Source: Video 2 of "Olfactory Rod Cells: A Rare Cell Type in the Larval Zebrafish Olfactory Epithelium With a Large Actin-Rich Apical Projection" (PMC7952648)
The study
The authors examine actin-rich structures at the surface of the olfactory epithelium in embryonic and larval zebrafish, using phalloidin staining of fixed fish, electron microscopy, mutants and live imaging of transgenic lines. The work started from rod-like, actin-rich projections ("olfactory rods") noticed in phalloidin stains of fixed fish.

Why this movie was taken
It is part of the live imaging of unfixed tissue. It shows part of an olfactory pit in a living, anaesthetised 6 days post-fertilisation larva carrying Tg(actb2:Lifeact-RFP), a ubiquitously driven label for filamentous actin. No drug treatment or mutation is mentioned. Single panel, one channel shown in grayscale: brighter means more Lifeact-RFP signal. Fast raster-scanned confocal time series at 5.98 frames per second; 40 frames, so about 6.7 s in all, played at about real speed (6 fps). Anterior is to the top, lateral to the left. Scale bar 10 µm. No clock is printed.

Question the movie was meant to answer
What do the Lifeact-labelled structures at the epithelial surface look like in the living larva, and does their shape or position change or stay the same over a few seconds?

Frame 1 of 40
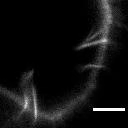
The olfactory pit is an open cup lined by an epithelium that meets the water. Ciliated and microvillous sensory neurons sample odorants there, and in larval zebrafish multiciliated cells, mainly around the rim, drive water through it. Lifeact-RFP binds filamentous actin in every cell type, so it marks the apical cortex and any actin-filled projection, while microtubule-based cilia should show little.

Here the epithelium's actin-rich apical surface forms a continuous curved band along the medial and posterior walls, around a dark lumen. A few cells stand out by sending slender projections into that lumen. One on the medial wall is about 10 µm long, tapers toward its tip and has a bright base at the surface, suggesting dense actin where it is anchored. A thinner, slightly bent one lies posterior to it, and a long, straight one rises from the posterior floor beside a hazier projection. Their length far exceeds that of ordinary microvilli, and they match the olfactory rods seen in fixed tissue, so fixation did not create them.

The experiment asks whether rods hold still or move. One frame cannot say: the bend, haze and faint oblique strands beside the medial rod could be real shape, or motion during the raster scan, perhaps from nearby beating cilia.

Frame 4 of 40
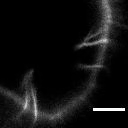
The rods are moving: within half a second they flex in the lumen while their bases stay anchored in the apical surface. The medial rod goes from nearly straight to kinked in its outer half, straightens, then kinks again, and its bright base barely shifts. The rod posterior to it loses its bent tip and lies straight, while the posterior-floor rod curves slightly toward its hazier neighbour. Lengths hardly change, and shapes reverse between frames about 0.17 s apart, so this looks like bending rather than actin assembly or disassembly.

The push is probably external, from water stirred by motile cilia or from direct contact with them; in other work, zebrafish nasal cilia beat at tens of hertz. Active movement by the rod cell is not excluded. At six frames per second the true rhythm is undersampled, and the line-by-line scan may exaggerate the kinks.

The oblique strands beside the medial rod persist in every frame, so they are probably real projections, meeting it near the kink, rather than a momentary motion streak.

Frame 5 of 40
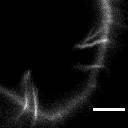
The rods on the posterior floor are swaying from fixed roots, their outer parts moving far more than their bases. The hazier projection now reads as a rod too: its bright base stays sharp in the apical surface, while its tip swings laterally by about 1 µm in 0.17 s. That gradient fits a flexible actin bundle anchored in the cell and pushed from its free end. Its neighbour's base is equally steady, but its outer half now looks doubled, either because the scan caught two positions or because a second projection lies alongside.

On the medial wall, the rod's bend reverses: the shaft about 6 to 7 µm from the base drops roughly 0.5 µm posteriorly and the last 2 µm flattens, so the tip no longer points posteriorly. The oblique strands now meet it nearer the tip, so they may touch it or feel the same flow. The rod posterior to it seems about 1 µm longer, but its faint, smeared end suggests the tip moved into focus; known actin protrusions grow far too slowly to explain this. What drives the sway remains unresolved.

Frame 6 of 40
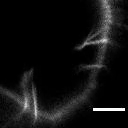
The medial rod is now bending in two opposite senses along its length, which a simple swing about its base would not produce. Its middle has moved about 0.7 µm anteriorly and its outermost part about 0.5 µm posteriorly, leaving a sharp kink where the oblique strands converge, while its bright base and roughly 10 µm length hold. A local push or contact at that junction would explain this. Uneven flow is also possible, and scanning a moving rod line by line could sharpen the kink.

The rod posterior to it appears about 2 µm shorter, losing the faint end seen 0.17 s earlier. Such a quick reversal supports its tip moving through the focal plane, not actin turnover.

On the posterior floor, the straighter rod's outer half is single again, so its doubling was probably motion during the scan. Its hazier neighbour instead shows a split end above a steady base, either one tip caught twice or two overlapping projections.

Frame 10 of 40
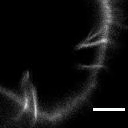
The rods keep flexing and springing back, as thin elastic actin bundles would if driven repeatedly from outside. Over two-thirds of a second the medial rod loses its double bend, nearly straightens, bends again with its outer half swung posteriorly, then straightens once more. Its base stays put and its length holds.

Similar shapes return about every half second here, but that need not be the true rhythm: a cilium beating at tens of hertz, sampled six times a second, could look this slow. The oblique strands persist, and where they meet the rod moves with its bend, sitting at the kink when it is sharp and nearer the tip when the rod is straighter. Contact therefore stays possible, though overlap in projection could look the same.

On the posterior floor, the hazier rod's split end gives way to a curved smear and then a narrower tip about 1.3 µm more lateral. That favours one tip caught twice, without excluding a second projection. The rods flex while the epithelial surface stays still to within about 0.1 µm, so drift of the whole larva is not moving them.

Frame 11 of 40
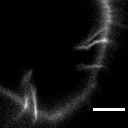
The medial rod bends sharply partway along, so the force on it appears to act along the shaft and not only at the free tip. In 0.17 s it goes from almost straight to kinked about 6 µm from its base, where the shaft has shifted about 0.6 µm posteriorly. The bright base does not move, the outermost part moves less, by about 0.2 to 0.4 µm posteriorly, and the length holds. This kink points the opposite way from the anterior bulge noted at frame 6, so the actin bundle can flex in either direction, though scanning a moving rod may sharpen the angle.

The oblique strands now approach the rod nearer its tip, with a gap at the kink. That weakens my earlier suggestion that they sit at the sharp bend and push there; flow or an unlabelled cilium is at least as likely.

The rod posterior to it keeps a crisp inner part while its outer end blurs, probably sweeping during the scan. On the posterior floor, the hazier rod's tip swings about 1 µm back medially over a steady base.

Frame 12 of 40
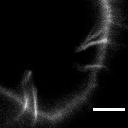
The medial rod springs out of its kink within 0.17 s and now forms one smooth, shallow arc, as an elastic actin bundle would once a local load shifts or lifts. The shaft at the former kink moves about 0.6 µm back anteriorly while the tip, free to move, swings nearly 1 µm posteriorly, and the bright base and overall length hold. The vanished angle leaves no lasting crease, which argues against a structural break, though line-by-line scanning may have sharpened it.

The oblique strands again separate into two fine lines that converge on the rod's outer half. They could be two thin projections, or one moving projection caught more than once.

On the posterior floor, the straighter rod's outer half looks doubled again, and the hazier rod's tip remains smeared over a steady base. Both fit continued sway faster than the scan resolves.

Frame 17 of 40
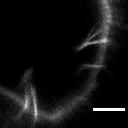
Whatever drives the rods keeps acting: after 2.7 s their motion has not died away, as it would after a single disturbance. Over this 0.84 s the medial rod straightens, sags posteriorly in its outer half, then within 0.17 s reverses to bulge anteriorly by about 0.9 µm with its outer end angled posteriorly. It ends bent in the same sense as it started but more sharply, still rooted at its bright base, so its anchored actin bundle keeps flexing both ways with no visible remodelling.

The oblique strands again resolve as two fine lines meeting the rod at its bend, about 6 µm from the base, whereas during the sag they ran beside it and met it nearer the tip. Their repeated separation makes two thin projections more likely than one caught twice, but whether they push the rod or merely overlap it remains open.

On the posterior floor, the straighter rod's outer end leans about 0.6 µm laterally over a fixed root in the last 0.17 s, while its neighbour's smeared tip suggests faster sway. Cilia-driven water remains a probable cause, though no cilia are visible.

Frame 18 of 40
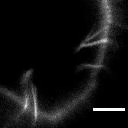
The medial rod's bend now sits about 2 µm nearer its tip than it did 0.17 s ago. The inner three-quarters of its actin bundle is almost straight and only the last 2 µm or so angles posteriorly, while the bright base holds. A bend sliding outward along an elastic shaft would look like this, as would two unrelated moments of faster bending, which this frame rate cannot tell apart.

The two oblique strands again meet the rod close to its bend, although the bend has moved. That partly restores the case for contact that frame 11 weakened, but shared flow or projected overlap could still align them.

The rod posterior to it keeps a steady inner half while its faint outer end curves posteriorly. On the posterior floor, the straighter rod's outer half splits in two again over a sharp root, probably sway during the scan, and its neighbour's tip stays smeared. Motion therefore remains concentrated toward the free ends.

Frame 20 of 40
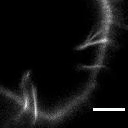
The medial rod's actin bundle relaxes again: over 0.33 s its sharp bend near the tip softens into a shallow curve. The tip swings about 0.6 µm anteriorly while the shaft just inside it sags posteriorly by about 0.5 µm, and the bright base does not move. The remaining bend lies about 5 to 6 µm from the base, nearer the root than before, so the outward slide I suggested at frame 18 is not a steady base-to-tip wave. That weakens any idea of a self-propagating beat and favours passive flexing under changing load, though the frame rate could hide a faster wave.

The two fine strands splay apart, and their meeting point with the rod also shifts toward the base. They keep tracking the bend, as contact or shared flow would predict.

The rod posterior to it straightens its curved outer end. On the posterior floor, the straighter rod's split outer half becomes mostly single, again supporting scan blur, while its neighbour's outer part still sways over a fixed root.

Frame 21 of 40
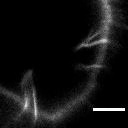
The medial rod is thrown back into a double bend within 0.17 s, so its load again acts partway along the actin bundle as well as at the tip. About 4 to 5 µm from the base the shaft dips slightly posteriorly, near 7 µm it bulges about 0.6 µm anteriorly, and the last 2 µm angles posteriorly. The bright base and the tip barely move. The bulge lies nearer the tip than the kink of frame 6 and close to the bend of frame 18, so the bundle can be bent at more than one place without lasting change, though line-by-line scanning may sharpen the angles. The two fine strands close in on the bend as it re-forms, which keeps contact plausible without proving it.

On the posterior floor, the hazier rod's outer part spreads into a broad, faint fan about 3 µm wide that merges with its neighbour's faint outer end, while both roots stay sharp. That probably records tips sweeping faster than one frame, though overlapping projections could add to it. The rod posterior to the medial one also blurs only in its outer end.

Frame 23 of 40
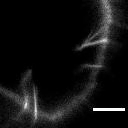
The medial rod is bent at changing points along its shaft, as expected if an elastic actin bundle is loaded unevenly from outside. The double bend gives way to a step only 4 to 5 µm from the base, which then straightens while a new bend appears about 7 µm out, near the tip. The bend thus jumps rootward and then tipward in 0.33 s with the base fixed, further weakening a regular base-to-tip wave, although undersampling could scramble one.

The two fine strands bow briefly as the step forms, so they are flexible too. They meet the rod tipward of that step, then lie near the new bend. This argues against contact causing every bend and favours shared flow, perhaps with intermittent touching.

The rod posterior to it curves posteriorly, then straightens with its outer half almost 1 µm more anterior. On the posterior floor, the hazier rod's tip remains a faint fan over a bright root, so fast sway probably continues there.

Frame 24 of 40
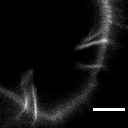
The two rods on the posterior floor move differently within 0.17 s, so they do not simply share one lateral push. The straighter rod's outer end swings about 0.4 µm laterally over a fixed root, while its neighbour's tip lies about 0.5 µm more medial. The neighbour's faint outer part stays broad, now as an oblique band slanting medially toward the tip, which may be a real lean or the tip sweeping sideways while successive lines were scanned. Because the two outer parts are scanned at slightly different moments, a single fast drive could also catch them leaning apart. Drift of the larva is excluded, since the epithelial surface holds still.

On the medial wall, the near-tip bend relaxes into a smooth arc and the tip recoils about 0.4 µm anteriorly, again consistent with passive elastic flexing. The two fine strands bow but stay close to its outer half, leaving contact unresolved. The rod posterior to it straightens, and its faint end reaches about 1 µm farther, probably by returning to focus.

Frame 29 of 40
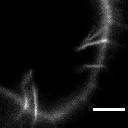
The rods keep flexing out of step with one another, with no common beat visible. Over this 0.84 s the medial rod's shallow arc nearly straightens, sags posteriorly about 6 to 7 µm from the base, straightens, sags again, then bends with its outer end angled posteriorly, all over a steady base. On the posterior floor, the straighter rod's outer half swings medially, laterally and medially again in the last half second, by about 0.5 µm each way. The hazier rod's faint outer part stays broad throughout, as if its tip sweeps within every frame.

That mismatch does not rule out one driver: sampled six times a second and scanned at different moments, rods pushed by the same fast-beating cilia could look unrelated. A slow pulse of the whole tissue, such as the heartbeat, is unlikely because the epithelium barely shifts. The two fine strands bow and straighten with the medial rod, favouring shared flow without excluding contact.

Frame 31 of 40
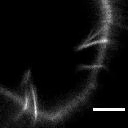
The two posterior-floor rods now lean the same way, so they can be pushed together as well as apart, as at frame 24. In the last 0.17 s, the hazier rod's tip and its neighbour's outer half each swing laterally by about 0.5 µm, while both roots hold. Passing water or a nearby unlabelled cilium could load both rods, but two frames are too few to tell a shared push from chance.

On the medial wall, the long rod's tip briefly turns up anteriorly, then the shaft settles into a smooth arc over its fixed base, again as a passive elastic bundle would. The two fine strands splay more clearly yet still converge on its outer half. The rod posterior to it straightens, and its blurred end becomes clearer about 1.5 µm farther out, probably by slowing or returning to focus, since actin could hardly grow so fast.

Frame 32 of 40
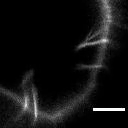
The rods are still being driven, and the medial rod bends again in its outer half. In 0.17 s its smooth arc becomes a nearly straight inner shaft with a bend about 6 µm from the base, where the actin bundle moves roughly 0.4 µm anteriorly while the tip shifts only about 0.2 µm and the base not at all. The shaft was bent in the same sense half a second ago, at frame 29, but its outer part then lay 0.4 to 0.5 µm more posterior, so this is a related shape and not a repeat. The two fine strands again converge near the bend, so shared flow and contact both remain possible.

On the posterior floor, the hazier rod's narrow tip spreads into a broad oblique band whose end lies about 0.6 µm more medial, probably a tip sweeping during the scan. Its neighbour's outer end broadens but its root holds, and the rod posterior to the medial one hardly changes, so the rods still do not move as one.

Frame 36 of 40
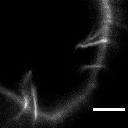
The medial rod keeps passing through reversible bends. In 0.67 s its actin bundle straightens, steps posteriorly about 4 to 5 µm from the base, then at 0.5 s bends sharply near 6 µm, more strongly than at the start, and changes again. Its inner 6 to 7 µm is now almost straight, and the outer end rises slightly anteriorly before its tip hooks posteriorly, all over an unmoved bright base. Four different shapes in four frames mean the shaft moves substantially between frames, so their order need not be the true order of the motion.

On the posterior floor, the hazier rod's outer part changes width only modestly over its sharp root, as continued fast sway would leave it, while its neighbour's outer half swings medially and back by a few tenths of a micrometre.

The two fine strands meet the medial rod at the 6 µm bend but tipward of the 4 to 5 µm step, so contact there cannot explain every shape. The rod posterior to it loses, partly regains and again loses 1 to 2 µm of visible tip, too fast for actin turnover and probably tilting out of focus.

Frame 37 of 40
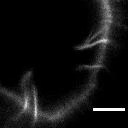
The load on the medial rod shifts rootward again: in 0.17 s the hooked tip opens out and the actin bundle settles into a shallow double curve. The shaft near the former hook moves about 0.8 µm posteriorly, the middle sags slightly, and a gentle bend now lies only 2 to 3 µm from the unmoved bright base. Losing so sharp a hook at once again fits elastic recoil, and its frayed outer end was probably still moving during the scan.

The two fine strands separate more clearly and meet the rod about 1 µm nearer its base, well tipward of the new bend, so contact there would not explain this shape by itself.

On the posterior floor, the hazier rod's outer part broadens into a curved band, while its neighbour's faint outer end shifts about 0.4 µm medially over a fixed root. The rod posterior to the medial one regains about 1 µm of visible tip, supporting tilt through focus.

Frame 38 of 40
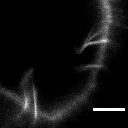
The medial rod makes its largest bend of the recording so far. In 0.17 s its shallow double curve gives way to a nearly straight inner shaft with a steep bend about 6 µm from the base. Inside the bend the actin bundle rises about 0.6 µm anteriorly, while its outer end swings about 0.9 µm posteriorly; the base holds. It was also bent near 6 µm three frames ago, but less far, with the end finishing more anterior, so the place of bending recurs more reliably than the shape. A fixed weak point, or a load that often acts there, could explain that; so could scanning a fast-moving rod line by line.

The two fine strands again meet the rod at the bend, and its outer part now continues almost in line with them. Contact there, or alignment by the same flow, remains possible.

On the posterior floor, the hazier rod's outer part stays broad, while its neighbour's outer half sharpens to a single line, probably moving less during the scan.

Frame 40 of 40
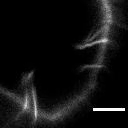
The medial rod recoils once more and ends the recording still anchored and intact. Within 0.17 s its actin bundle goes from sharply bent to almost straight, the outer end swinging more than 1 µm anteriorly; 0.17 s later it settles into a shallow double curve with a slightly upturned tip. Even its largest bend is therefore undone within one frame, as expected of an elastic bundle, while the true rate of motion stays hidden by undersampling. The two fine strands meet it tipward of the former bend as it straightens, then lie closer alongside, so shared flow or intermittent contact remains possible.

On the posterior floor, the hazier rod's outer part narrows, then spreads below a sharper tip, while its neighbour's outer end blurs. The rod posterior to the medial one curves posteriorly and loses about 1 µm of visible tip, probably out of focus.

Over 6.5 s, then, rod bases hold position while shafts flex reversibly, probably pushed by cilia-driven water. Without labelled or stopped cilia, active movement by the rod cells is not excluded.

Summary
The larval olfactory pit is a water-filled cup whose epithelium carries a Lifeact-RFP-labelled apical actin band. From the start (0 s), a few cells project long actin-rich rods into the lumen: two on the medial wall and two on the posterior floor. The best resolved, about 10 µm long, arises from a bright base on the medial wall. Throughout the 6.5 s between the first and last frames, the epithelial surface and the rod roots stay put, to about 0.1 µm, while the shafts flex and recover, moving more toward their tips. The medial rod shows a double bend at 0.8 s, a sharp posterior kink at 1.7 s, and a smooth arc 0.17 s later. It bends doubly again at 3.3 s, forms another arc at 5.0 s, makes its largest bend at 6.2 s and is almost straight 0.17 s later. On the floor, one rod's outer part stays smeared, as if sweeping within each frame, while its neighbour sways less. Anchored, elastic actin bundles pushed by cilia-driven water would behave this way, but no cilia are visible.

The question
In the living larva, the structures are slender, surface-anchored rods that match the projections seen in fixed tissue. Their base positions hold over 6.5 s, but their shapes and tip positions change repeatedly. The movie answers this clearly: frames 1, 11, 21, 31 and 40 show the same rods on the same roots, and frames 11 and 12 show a kink vanish within 0.17 s. Exact shapes and lengths are answered only partly, because scanning distorts fast motion and tips leave focus. The movie does not show whether the rods move actively or passively, their true frequency, or which cell type bears them.

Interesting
First, the rods probably move much faster than this recording can follow. The medial rod's shape shows only a weak tendency to recur after three frames (half a second), and the other rods show no such recurrence, so a shared 2 Hz rhythm is not supported; fast beating at about 16, 20, 22 or 26 Hz could all appear as 2 Hz here. In the paper's 50 frames-per-second companion recording of a different, 5-day larva, one rod sways at 17 Hz, and the transmitted-light image along the pit surface several micrometres away flickers at the same 17 Hz, as nearby beating cilia would; the other rods there gave no clear peak. Larval nasal cilia near 25 Hz have been measured elsewhere (PMC9940908). Shared frequency favours a ciliary drive but does not prove it. Imaging at over 100 frames per second with labelled cilia, in normal and cilia-motility mutant larvae, would test it and check for active movement.

Second, the signal of the posterior medial rod, and more doubtfully the straighter floor rod, seems to continue about 1 µm below the surface band. Rods may have an embedded actin rootlet that resists bending. Confidence is low, since tilt could mimic this; electron microscopy or thin optical sections could check.

Third, two fine Lifeact-positive strands persist beside the medial rod and often meet it near its bends. They may be thinner projections that touch it or share its flow. Their persistence is clear, contact is not; fast volumetric imaging with single-cell labelling could test it.

